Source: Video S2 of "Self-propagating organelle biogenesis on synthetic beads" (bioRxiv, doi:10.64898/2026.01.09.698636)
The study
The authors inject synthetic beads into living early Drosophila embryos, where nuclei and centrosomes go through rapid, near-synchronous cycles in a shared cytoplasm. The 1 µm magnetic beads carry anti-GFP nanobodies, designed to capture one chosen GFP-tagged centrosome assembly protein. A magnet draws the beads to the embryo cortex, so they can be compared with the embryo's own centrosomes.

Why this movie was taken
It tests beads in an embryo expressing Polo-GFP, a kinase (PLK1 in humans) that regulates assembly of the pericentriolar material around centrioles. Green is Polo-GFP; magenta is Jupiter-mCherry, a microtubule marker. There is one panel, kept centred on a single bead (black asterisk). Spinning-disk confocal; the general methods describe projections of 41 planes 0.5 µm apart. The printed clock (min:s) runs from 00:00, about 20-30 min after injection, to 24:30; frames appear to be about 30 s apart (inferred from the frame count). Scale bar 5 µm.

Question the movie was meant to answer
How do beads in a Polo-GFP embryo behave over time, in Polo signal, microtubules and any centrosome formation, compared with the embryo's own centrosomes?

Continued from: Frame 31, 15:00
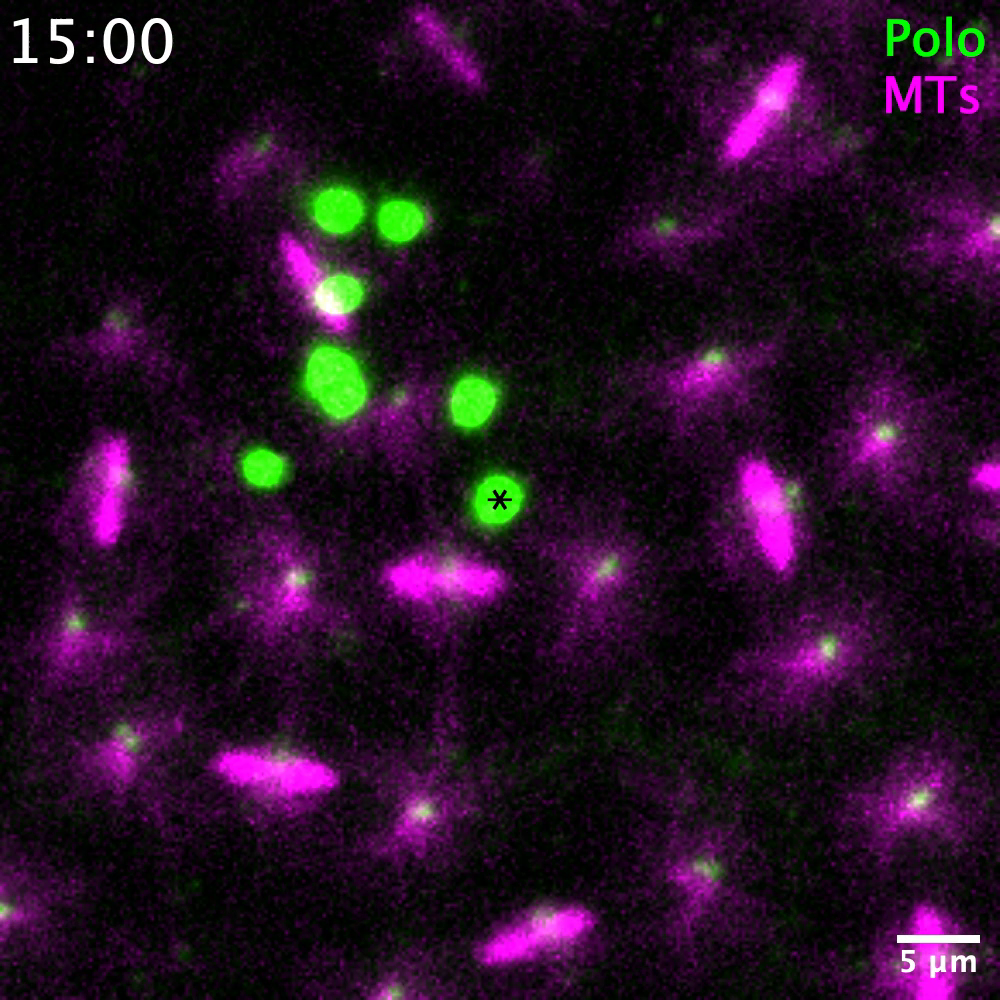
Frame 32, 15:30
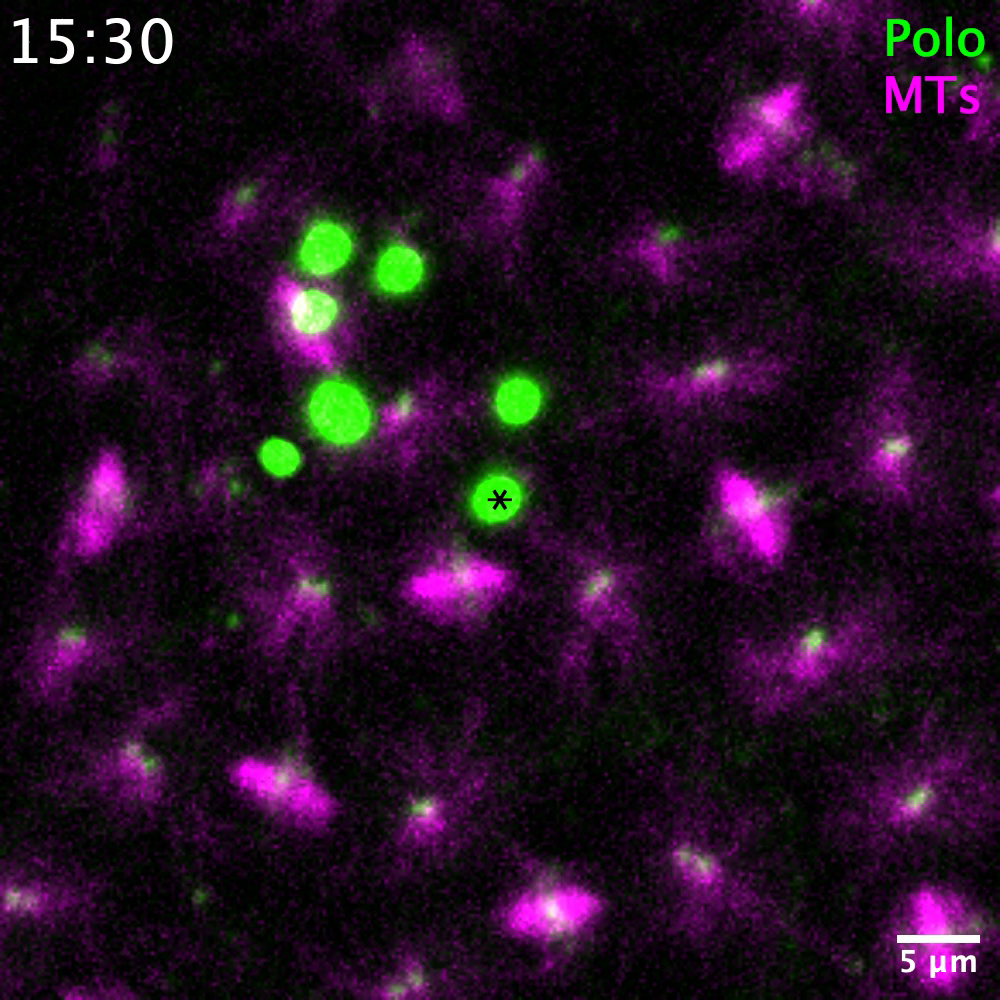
The embryo is passing through telophase, and its central spindles are starting to come apart. Below the marked bead the remnant shortened from about 7.5 to 6.2 µm while staying about 3 µm thick, and others shortened by about 1 µm, so the bundles are becoming stubbier. Polo sits at their middles as a thin bar about 4 µm long across the bundles, reaching slightly beyond their sides. The antiparallel overlap therefore probably persists, with Polo perhaps also marking material in the plane between daughter nuclei.

Pole separation has reversed: the centrosomes below the marked bead moved from about 18.7 to 17 µm apart, and three other pairs came 1.3-1.7 µm closer. This repeats the retraction seen by 06:30 and its recurrence makes relaxation of the midzone more likely than tilt. Several centrosomal Polo foci are now two-lobed, some with lobes 1-1.5 µm apart, so centriole pairs are probably disengaging.

At the cluster, the pale tint now spans the whole bead over the broadened midzone, as overlap predicts. The unexplained pale edge moved from one side of its bead to another, so is unlikely to be anchored there. The marked bead has neither split nor formed an aster.

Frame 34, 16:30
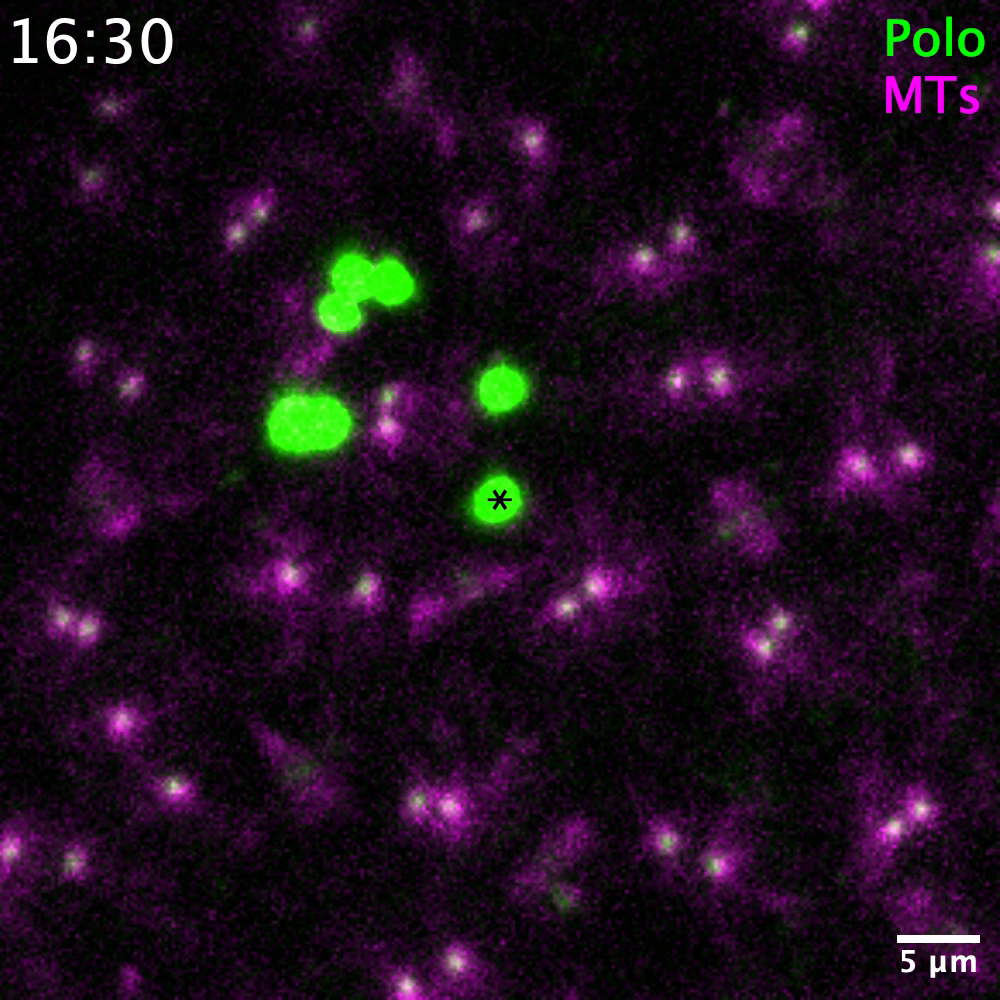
The embryo is leaving mitosis, and its centrosomes have split to provide the poles of the next cycle. At the left pole below the marked bead, the sister centrioles were about 2 µm apart at 16:00 and 4.6 µm at 16:30. The right pole lags at about 2.2 µm, and pairs elsewhere range from about 1.7 to nearly 6 µm, so disengagement is shared but separation is uneven. Each centriole now has a compact aster centred on its Polo, replacing the diffuse telophase arrays.

The central spindles have faded to thin remnants with weak Polo, probably as the antiparallel bundles dissolve and release it. Without this strut, the two poles have drawn closer, from about 17 to 15 µm.

At the cluster, the pale bead lost almost all its tint as the midzone dissolved, again supporting overlap. Beads gathered into touching groups, perhaps by flow or magnetic attraction, yet even grouped beads have no aster of their own. The adjacent embryonic centrosome split normally; the marked bead remains without microtubules.

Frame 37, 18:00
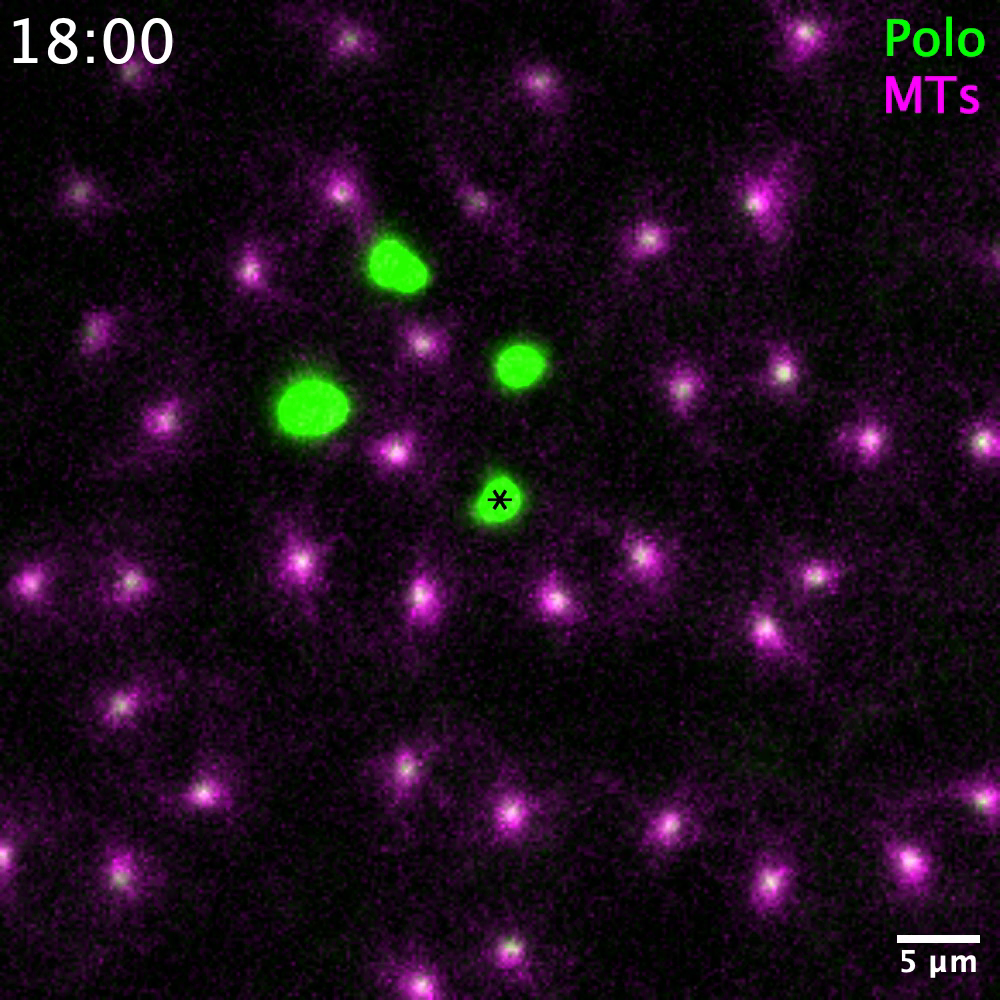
The embryo has entered interphase, and its sister centrosomes are separating around the new nuclei to set up poles for a third division. Below the marked bead, the earlier-splitting pair widened from about 4.7 to 7.6 µm, slowing slightly. The lagging pair went from about 2.2 to 5.9 µm at a steadier pace, so the initial difference is narrowing. Most other pairs are now about 6-7 µm apart. The last central-spindle bundles and their Polo were nearly gone by 17:00, and each centrosome now has a compact aster, much as at 08:00. The cycle has therefore continued normally despite the beads.

The pair beside the bead cluster separated from about 2 to 6.7 µm, as expected of embryonic centrosomes. The cluster's pale tint vanished with the midzone, again supporting overlap. One clustered bead shrank and disappeared by 17:30, probably sinking out of depth, while the two large beads merged into one outline, perhaps by stacking. A faint microtubule-marker fringe touched one edge of the marked bead at 17:00 and was gone 30 s later, so it was probably a passing strand or a shift between channels. Neither the large beads nor the marked bead has an aster, so captured Polo remains ineffective after a second mitotic exit.

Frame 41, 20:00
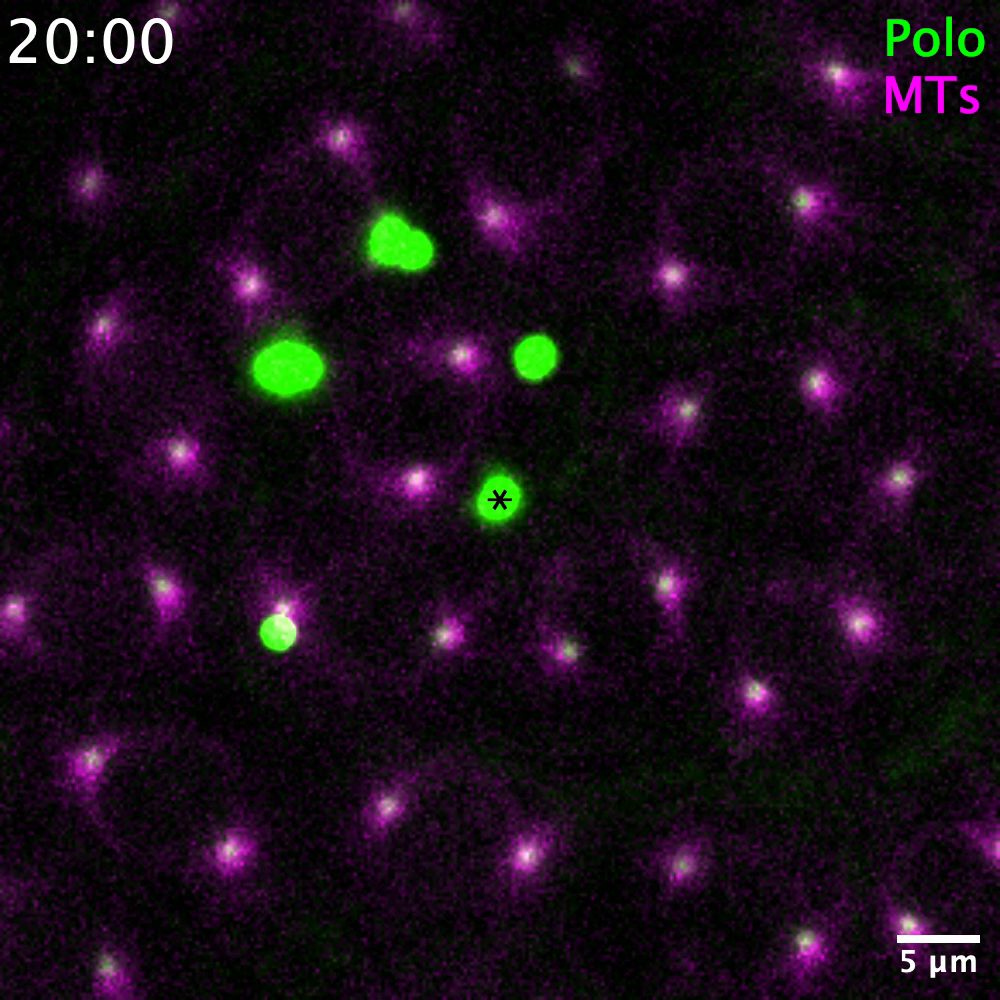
The embryo is still in interphase, with centrosome separation reaching a plateau. The earlier-splitting pair below the marked bead went from about 7.6 to 9.7 µm by 19:00, then stayed near 10 µm. The lagging pair stalled near 7 µm, so the two nuclei still differ. Most other pairs are now 8-10 µm apart.

Faint microtubule rims outline nuclei that remain dark inside. Five minutes after the previous telophase-like stage, at 10:30, nuclei already held a Polo haze, so this interphase appears longer. In other work, late syncytial cycles slow as Chk1 delays Cdk1 activation.

A new bead appeared by 19:30, probably rising from below, and by 20:00 lay about 1.5 µm from the earlier-splitting pair's left centrosome. Its pale side overlaps that centrosome's aster, which predates it, so bead nucleation is unlikely; attachment is unproven. The marked bead still has no aster, though an embryonic centrosome has come within about 5 µm.

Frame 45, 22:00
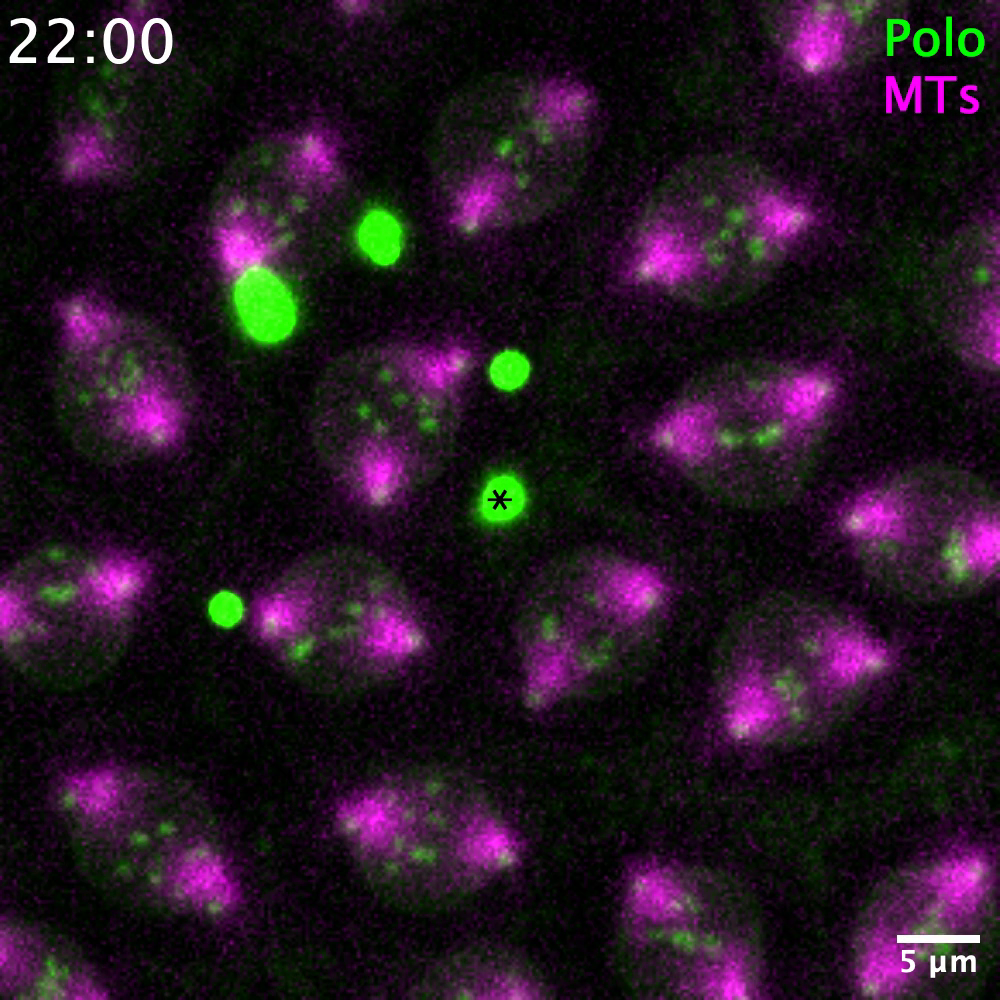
The nuclei have entered a third mitosis. A weak Polo haze entered some of them by 21:00 while their asters stayed compact; the microtubule marker rose only about 30 s later. By 21:30 a few nuclei, ahead of the rest, already had Polo spots and brighter asters. By 22:00 nearly all show discrete spots, probably kinetochores, and dense microtubules pushing in from both poles. The haze still ends sharply, again fitting semi-closed mitosis. This stage comes about 10.5 min after its counterpart at 11:30, versus 9.5 min before, so the cycle has lengthened modestly. The two pairs below the marked bead have evened out: the lagging pair widened from about 7 to 9 µm while the other drew in from about 10 to 8.6 µm, so both may be settling to the width of their nuclei.

The bead beside the other pair was still strongly pale at 20:30, then lost its tint gradually from 21:00 to 22:00 as its distance from the centrosome grew from about 2 to nearly 3 µm, which supports overlap and argues against stable attachment. The large bead's pale edge now meets an expanding embryonic aster. The marked bead still has none, so a third mitotic entry has not made its Polo organise microtubules.

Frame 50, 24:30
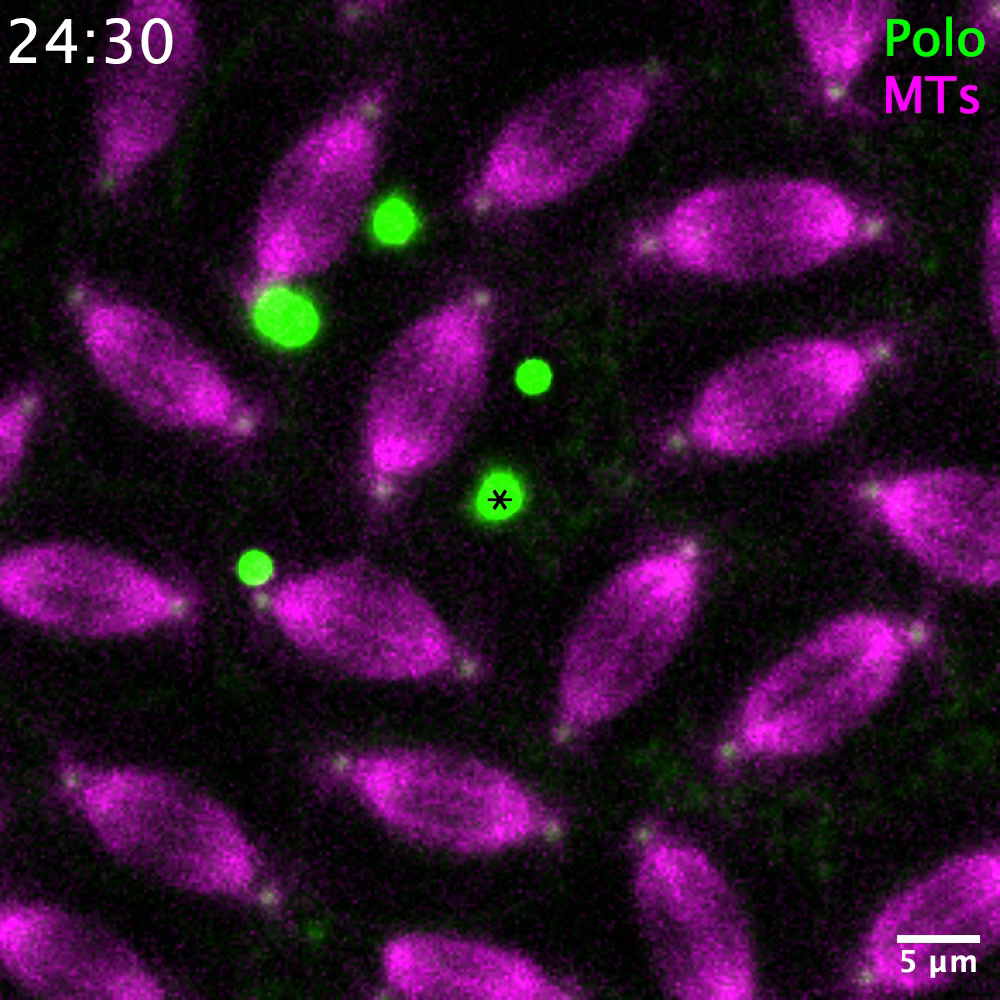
The nuclei have built their third set of spindles and are in metaphase, with no clear sign of anaphase yet. The scattered Polo spots gathered at the spindle centres by 22:30-23:00 as microtubules filled the nuclear regions, then dimmed and nearly vanished by 24:00-24:30, as expected if kinetochores congress and then lose Polo on attachment. In the two spindles below the marked bead, the poles moved from about 9 to 11.5 µm apart by 23:00, then slowly to 13-13.5 µm. Centrosomes now sit just beyond the bundles. The spindle middles are no dimmer relative to the halves than at 23:30 and the sides still bulge, as at 12:30-13:30; the parallel-sided form of 14:00, also 2.5 min after mitotic entry, has not been reached, so this metaphase may be slightly longer. The spindles are shorter than in the second division (about 16 µm), again fitting scaling in a more crowded embryo.

The bead left of these spindles turned pale while overlapping an embryonic pole, then lost most of its tint as they parted, while the centrosome kept its own Polo focus.

The marked bead has organised no visible aster in three mitotic entries. Bead-bound Polo is therefore insufficient here, perhaps because it lacks active Polo or the Spd-2/Cnn scaffold; neither was measured.

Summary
The syncytial fly embryo runs its nuclei and centrosomes through near-synchronous cycles in shared cytoplasm. Mitotic entries came at about 02:00, 11:30 and 22:00, so the cycle lengthened from about 9.5 to 10.5 min. At each entry, Polo first filled the nuclei as a haze and then formed spots, probably on kinetochores. Centrosomal asters brightened and microtubules pushed into the nuclear regions. Spindles formed within about a minute; the Polo spots gathered at their centres and faded over about 2 min. The first two spindle sets elongated through anaphase (about 04:30-05:00 and 14:00-14:30), then collapsed to central spindles crossed by a bar of Polo (05:30 and 15:00). Centrosomes split as mitosis ended (06:00-06:30 and 15:30-16:30), and the sisters separated around the new nuclei to provide the next poles. The movie ends with a third spindle set in metaphase. Throughout, the beads held intense Polo-GFP but drifted, grouped or left the imaged depth without building asters.

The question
Beads capture far more Polo-GFP than any centrosome yet form no visible aster, do not split and serve as no spindle pole, while embryonic centrosomes do all three. Around the marked bead the microtubule marker stays near background in all three mitoses, even close to active spindles. The exceptions are one-frame traces at 06:30 and 17:00: the first was strongest toward a neighbouring aster, and neither persisted. Pale tints on other beads came and went with overlapping spindles or asters, so they are poor evidence for nucleation. One bead had a short Polo-rich rod beside it (12:00-14:30) without microtubules. In the same study's companion movies, Plk4 beads look similarly inert while Sas-6/Ana2 beads are bright in the microtubule marker, so an active bead would have been visible. The movie answers clearly for visible microtubule organisation: captured Polo is not sufficient here. It answers only partly for centrosome formation, because no scaffold or centriole marker is shown, weak nucleation could be missed, and saturation hides changes in Polo loading. It cannot explain the failure; captured Polo may be inactive or sterically blocked.

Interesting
1. Centrosomes repeatedly sat just beyond the dense spindle bundles (04:00, 12:30-13:00, 24:30), and in the second mitosis the gaps closed at anaphase. Spindle poles may be focused partly without tight centrosome attachment. I am confident of the gaps but not the cause. Imaging uninjected embryos, and perturbing dynein or Ncd, would test this.

2. Poles recoiled as central spindles loosened, from about 21 to 17.5 µm in the first exit and 18.7 to 15 µm in the second. The midzone may act as a strut under compression. I am fairly sure of the recoil, less of the mechanism. Laser-cutting the midzone should trigger it early; 3D tracking would exclude tilt.

3. Nearby centrosomes matured, split and built spindles despite Polo-rich beads, some within 3 µm. Polo may be abundant or exchange quickly, so beads do not deplete it locally. I am moderately sure, since centrosomal Polo was not quantified. Measuring it against bead distance, with photobleaching and a kinase-activity sensor, would test this.

